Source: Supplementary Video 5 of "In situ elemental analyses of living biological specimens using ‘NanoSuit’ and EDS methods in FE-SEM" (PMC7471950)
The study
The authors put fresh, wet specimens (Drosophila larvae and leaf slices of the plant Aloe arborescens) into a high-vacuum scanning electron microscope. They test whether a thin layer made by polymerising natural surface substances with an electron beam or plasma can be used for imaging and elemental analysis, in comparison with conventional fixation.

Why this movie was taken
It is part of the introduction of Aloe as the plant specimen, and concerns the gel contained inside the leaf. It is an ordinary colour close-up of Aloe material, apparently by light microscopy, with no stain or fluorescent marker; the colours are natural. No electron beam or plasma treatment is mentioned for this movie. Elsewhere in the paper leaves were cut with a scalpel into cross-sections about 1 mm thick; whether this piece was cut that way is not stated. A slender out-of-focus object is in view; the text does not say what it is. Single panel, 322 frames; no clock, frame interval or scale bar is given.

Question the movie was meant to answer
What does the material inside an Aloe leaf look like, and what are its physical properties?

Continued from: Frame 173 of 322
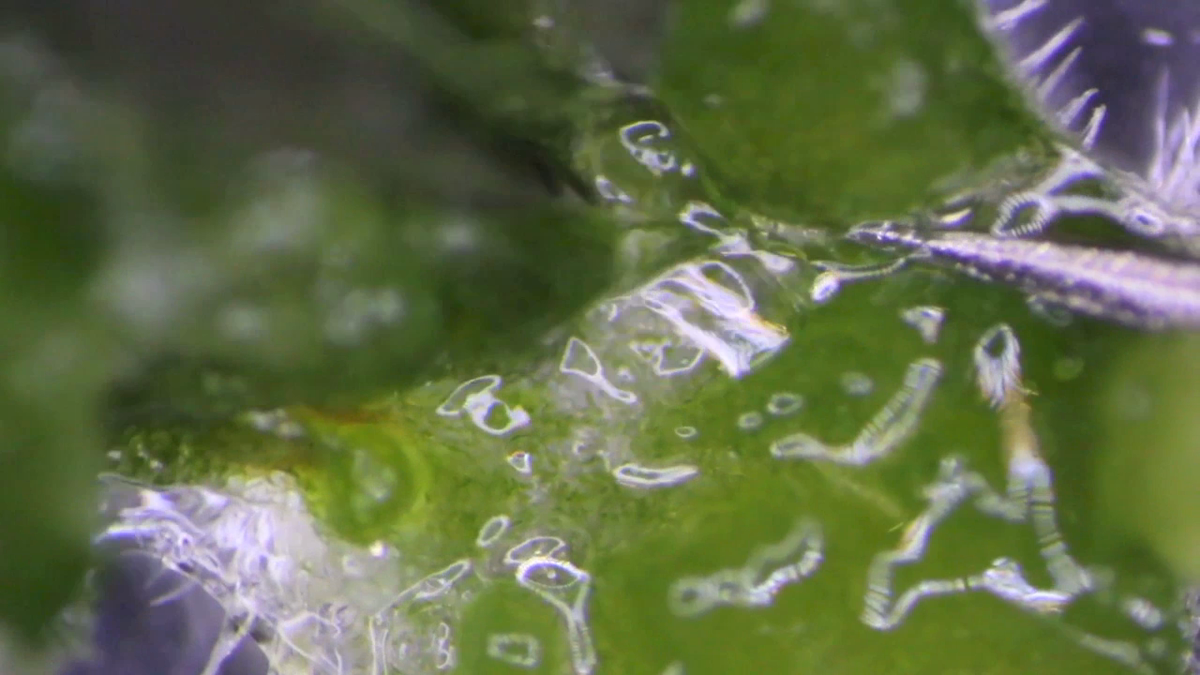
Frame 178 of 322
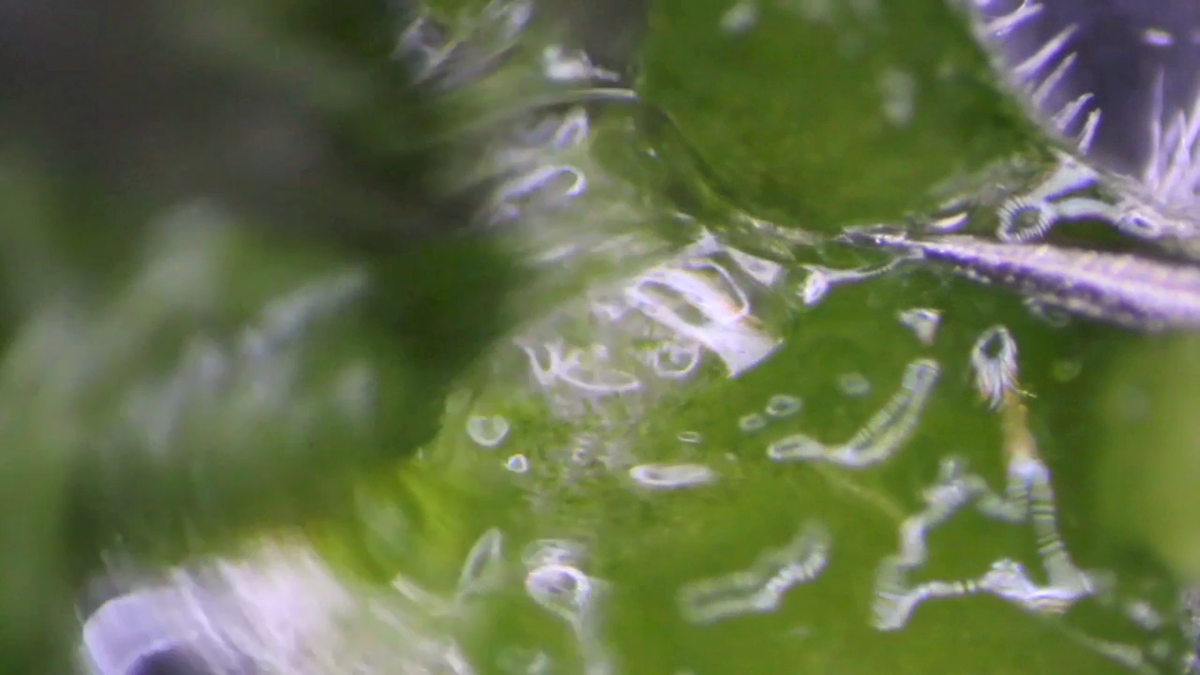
The mucilage is being stretched across a reopening cleft, and it bridges the gap without a visible break. The flap creeps at first, then swings away from the upper lobe, fastest at the end. Behind it, clear material bearing long, fanned reflections spans the space from flap to lobe, probably gel drawn out faster than it can drain; motion blur exaggerates the streaks in the last frames.

Reflections near the flap change most. An angular patch shrinks to a small smooth ring and a pointed loop flattens, as expected if the film is being thinned or tilted, while the ridged patch beside the probe keeps its form. At the storage-tissue edge, a smooth, curved rim thickens before the fast phase, so it is not just blur. Surface tension probably rounds the free gel there as load shifts.

The junction tissue is dragged along late, so the pull reaches it, but the near lobe and probe stay put. The late acceleration suggests handling rather than recoil.

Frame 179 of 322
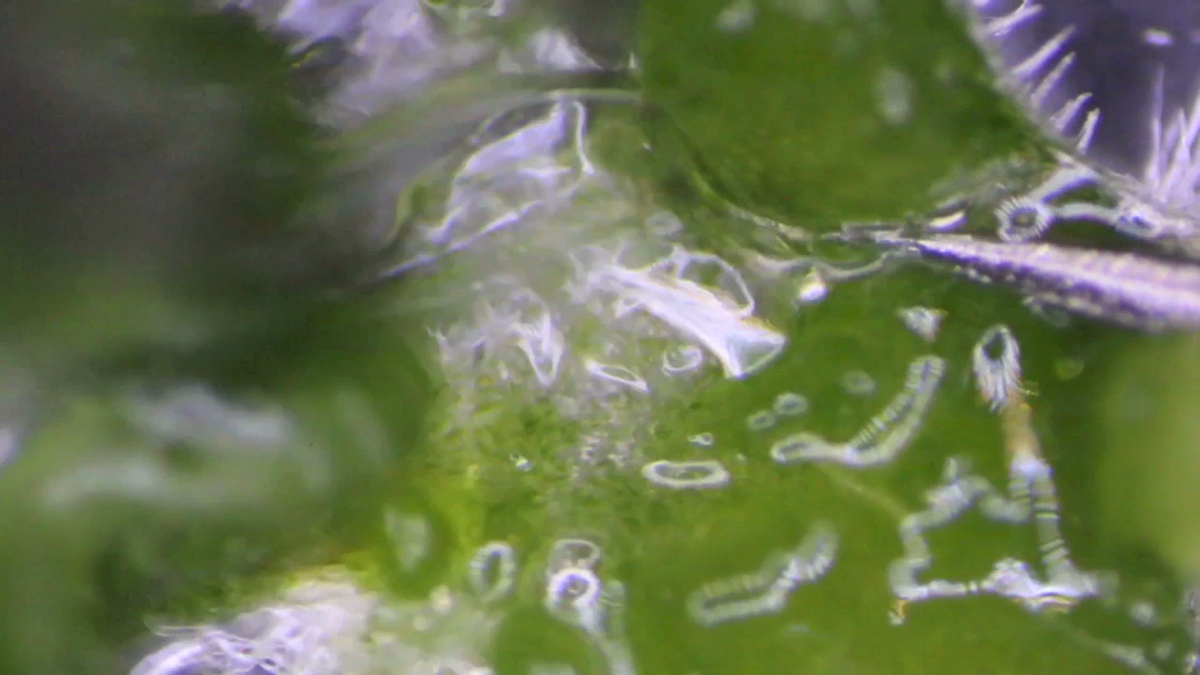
The mucilage still bridges the cleft as the flap pulls further away, and for the moment it looks like a creased film rather than a smooth liquid. As the motion blur drops, the fanned reflections resolve into an angular, sharp-edged fold between flap and upper lobe, so blur made much of that streaking. The flap has only just swung, so surface tension has had little time to round the fold; the creases fit a viscous gel as well as a stiff one, and torn storage-cell walls could also hold them.

Beside the probe, the separate ridges merge into one straight band pointing toward the flap, as expected if the film is pulled taut, though tilt could contribute. The near lobe's reflections shift slightly together, so a little of the load, or a small tilt, reaches it. Around the junction, small rings shrink or vanish and a mottled surface shows, perhaps cut photosynthetic tissue with a thinned coat.

At the storage-tissue edge, the smooth rim gives way to crumpled clear material, probably slackening as its support moves. No break or recoil is visible.

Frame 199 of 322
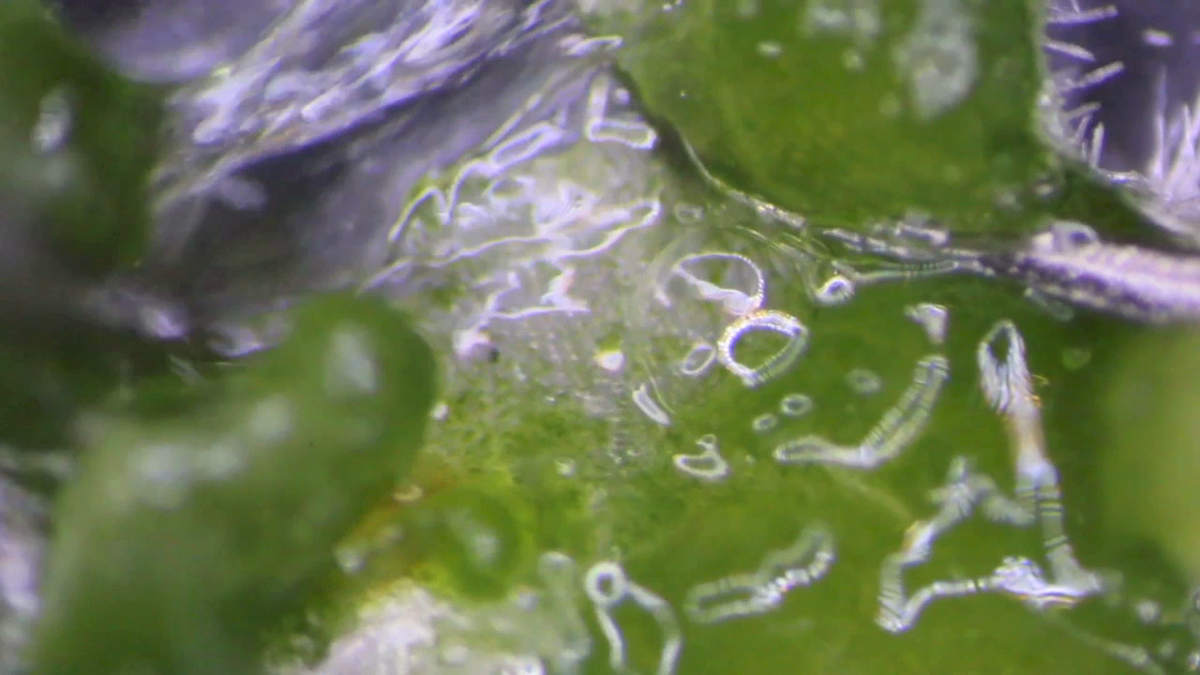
The mucilage relaxes where the load eases, yet still carries strain as a sheet where the tissue keeps moving. As the flap slows, the straight band beside the probe opens into a smooth ring within about three frames and then holds that form, so that gel was probably releveled by surface tension; changed tilt or lamp shading could contribute. At this small size the gel therefore smooths quickly. Nearer the flap, the outlines round only partly and creases persist, perhaps supported by torn storage-cell walls.

The settled flap reveals clear material bridging the opening, with a smooth, curved rim around a window onto the background. A brief mid-interval shift moves the upper lobe, hides the wet patch by the probe and stretches a ring at the junction into a loop. After a pause, the flap moves again: the streaked sheet lengthens toward it and the rim disappears. The rim may have been stretched out or broken, but no retracting end is visible, so elastic recoil remains unproven.

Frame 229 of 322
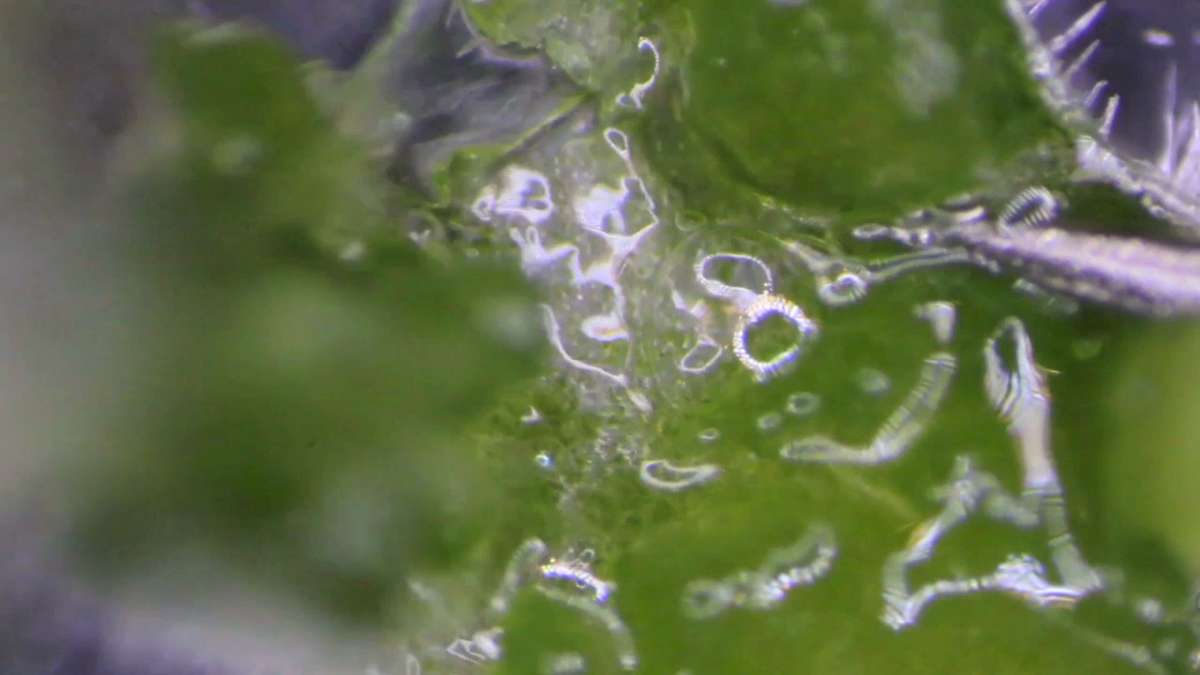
The mucilage shortens as the pulled leaf flap comes back toward the junction, so a drawn sheet can gather without visibly snapping. Early on, its streaks are long and taut and converge on the edge of the flap, whose mottled cut face then comes into view. As the flap creeps closer, the streaks shorten while staying fairly straight, and a smooth gel edge beside them shortens too, with only a slight bend. Limp film should sag or buckle, so some tension probably remains, from surface tension or from the entangled mannans. Because the flap sets the pace, this is not proof of elastic recoil.

At the junction, long parallel reflections first become a connected network, then smoother, rounded loops as the flap closes quickly at the end. The gel is probably being pushed together and releveling. The near lobe's coat stays almost unchanged. A blurred mass then hides much of the far side, so the fate of the sheet's attachment there is unknown.

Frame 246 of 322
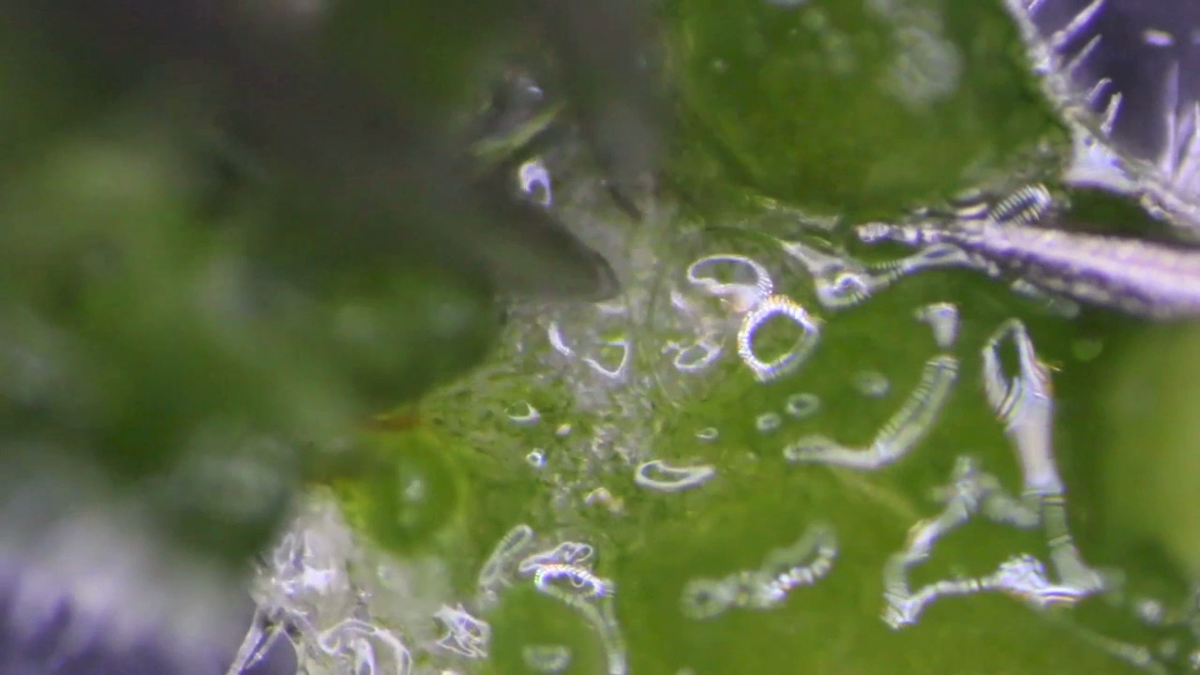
The mucilage film at the junction is probably being disturbed directly by a tool. A dark blurred mass sweeps in, and the junction reflections first dim with their outlines kept, which is lamp shading rather than flow. Later the long lower contour breaks into specks and short arcs while the near lobe and the rings beside the probe hold still, so the local film was probably reshaped, although blocked light could contribute. At the end a dark, tapered tip comes almost into focus there, with a second dark strip behind it. These could be forceps prongs about to grip or probe the gel, which supports the second tool I suspected; contact is not certain.

As the flap clears the storage-tissue edge, the clear material there appears crumpled and strand-like, still attached to the tissue. A watery sap would round up, so the mucilage is probably stiffened by entangled mannans and torn cell walls. The discoloured spot reappears largely by uncovering. Recoil remains untested.

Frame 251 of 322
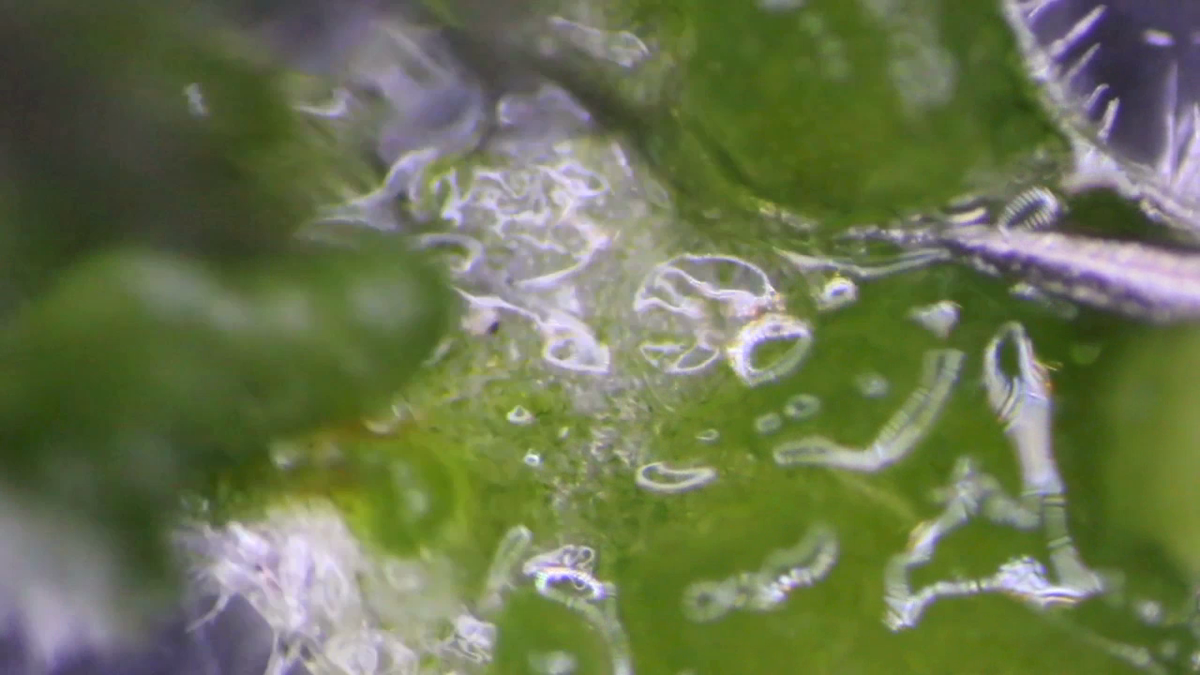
The mucilage at the junction is probably being pulled by the tool, and it follows as a creased, cohesive mass. The dark tip barely moves at first, then withdraws quickly, leaving a pale mound covered in folded ridges. Some ridges taper toward the retreating tip, as they would if gel clung to it and was drawn into peaks. This makes the contact I was unsure of more likely, although much of the mound is simply uncovered and better lit, and no strand can be followed to the tip.

The pull seems to spread through the film: beside the probe, one ring broadens and gains inner folds, its neighbour flattens, and the looped patch next to them shrinks to a spot. The near lobe's coat stays almost unchanged, so lamp shading alone cannot explain this.

The many fine folds suggest an entangled mannan gel, probably carrying torn storage-cell walls, wrinkling faster than surface tension can smooth it. The clear material at the storage-tissue edge also shifts outward and bunches up, but no recoil is visible.

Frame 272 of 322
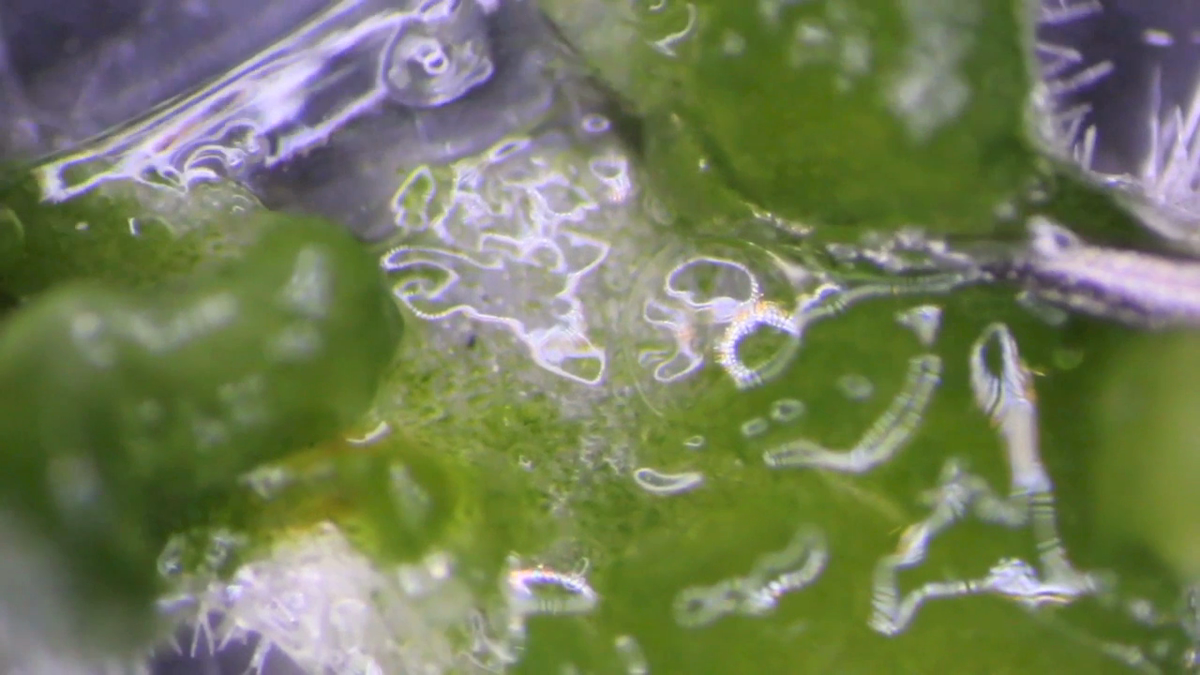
The mucilage again forms a clear sheet carried between the far-side flap and the junction, while the gel the tool disturbed begins to smooth out. The blurred mass clears quickly, so part of this is uncovering. After that, however, the film's reflections lengthen from a short loop on the flap into long streaks along a nearly straight free edge, as expected of a cohesive film under tension. Late on, the streaks crowd together and small curved loops appear where the sheet meets the flap, perhaps gel gathering at its attachment. A rounded body in the sheet, probably a bubble or thicker drop, stays in place without visibly running off. The upper lobe slides outward over the probe at about the same time, which hides the tip and the wet web beside it and may add to the pull.

At the junction, the tight folds open into broader, connected loops while the tissue moves little. Surface tension is probably releveling a viscous gel, so the earlier wrinkles were at least partly temporary rather than held by cell walls. The storage-tissue material bunches into a compact mound with fine projections, perhaps torn walls. The sheet is still held at its ends, so recoil remains untested.

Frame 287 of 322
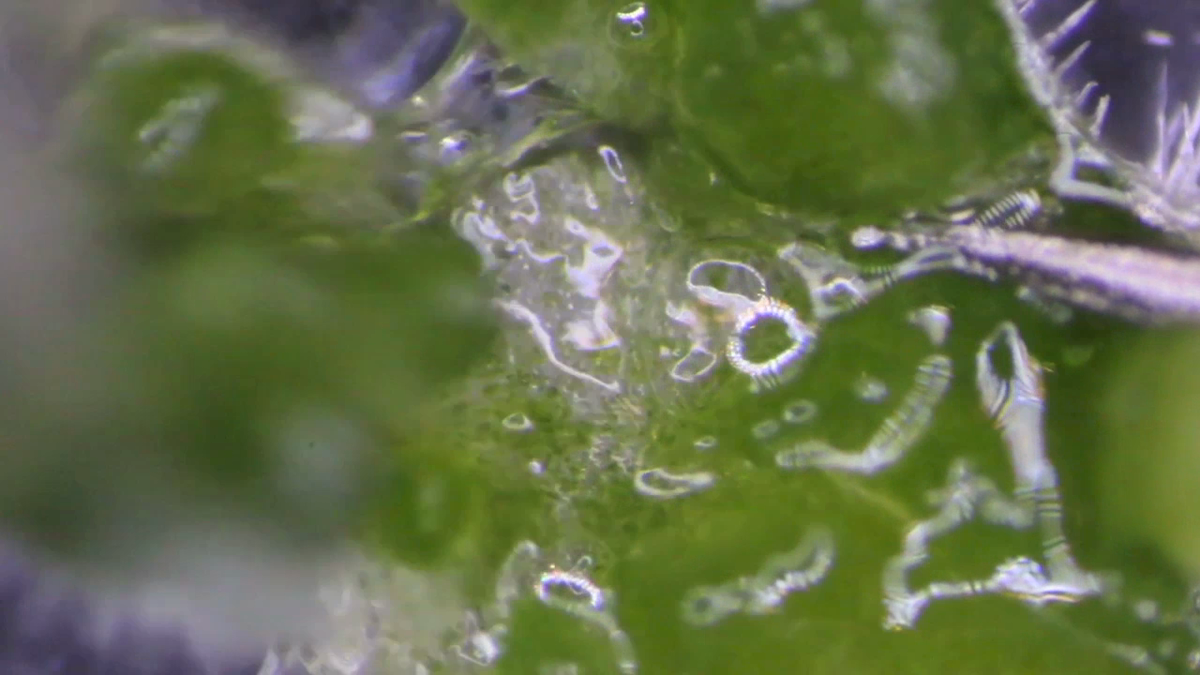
The mucilage sheet gathers as its far-side support swings back toward the junction, another shortening without a visible snap. At first the sheet holds nearly still, with its streaks merely broadening. The flap then moves in quickly, and the long, straight streaks collapse into a short, forked ridge with an inward-curving edge, still joining flap to junction. Surface tension and entangled mannans probably draw the slack film into this ridge, but the flap sets the pace, so elastic recoil is not shown.

Meanwhile the upper lobe slides back off the probe, whose shaft stays where it was, and the tip comes back into view. A curved web of clear material between the lobe's outer edge and the shaft, with a striped reflection beside it, reappears much as it looked before the lobe covered it. Gel therefore probably wets the probe and holds a lasting bridge there, rather than being newly drawn out. The near lobe's coat hardly changes.

The junction folds largely persist until a blurred mass covers the far side, so their final fragmentation may be lamp shading. The ring beside the probe closes then too.

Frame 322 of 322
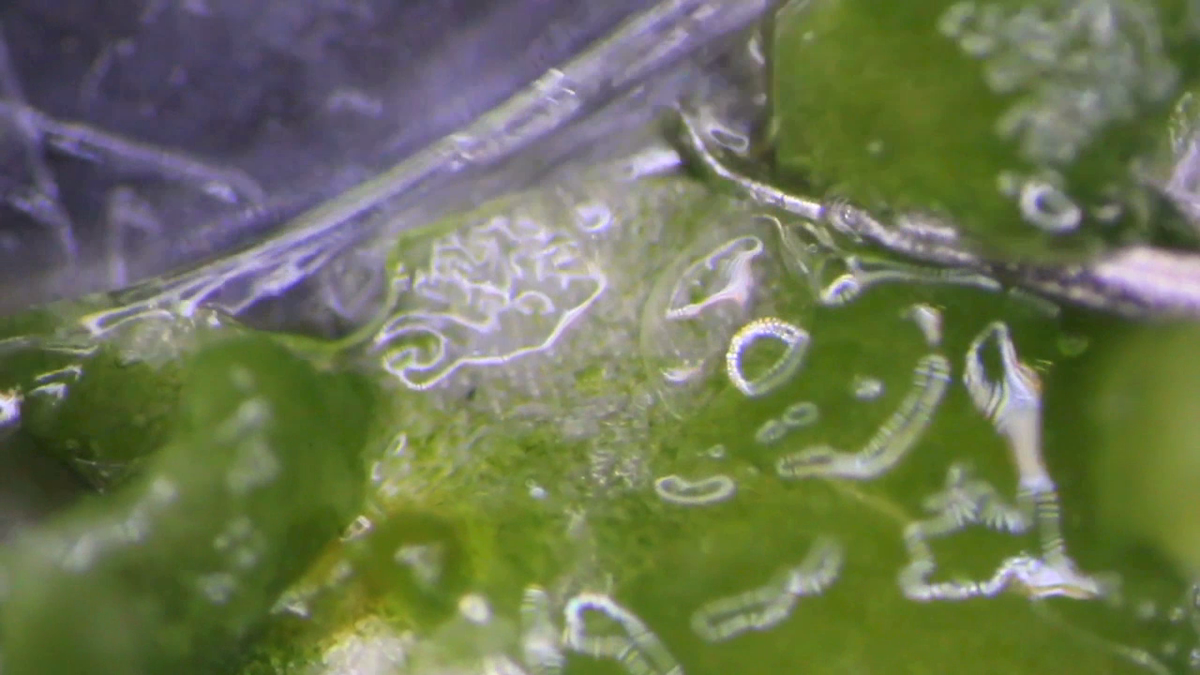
The mucilage ends the movie stretched between separating leaf pieces, with its sheet gathered into a long, nearly straight band that does not visibly break. The flap covers the far side at first, then swings away quickly and uncovers a sheet with an inward-curving edge. As the flap slows and the upper lobe shifts outward, that edge straightens and its streaks bundle together, fanning into several strands at the flap. Surface tension probably gathers gel into this rim, while entangled mannans, perhaps with torn cell walls, carry the pull.

The junction film changes from a broad bright patch to fine, winding ridges inside a smooth contour, so the moving tissue probably wrinkles it again. Beside the probe, clear material is drawn into a narrow ridge along the shaft as the upper lobe moves, supporting wetting and adhesion. The pull also reaches the near lobe: as the flap swings, the lobe shifts under the fixed probe, its teardrop briefly joins the arc beside it and the outline below flattens. Most of this reverses within about seven frames. A lobe that tilts and settles back explains it better than gel recoil.

Overall, the leaf gel is clear, clinging and cohesive. It smooths quickly in small patches and slowly in broad, folded ones. No free release was seen, so its elasticity remains unproven.

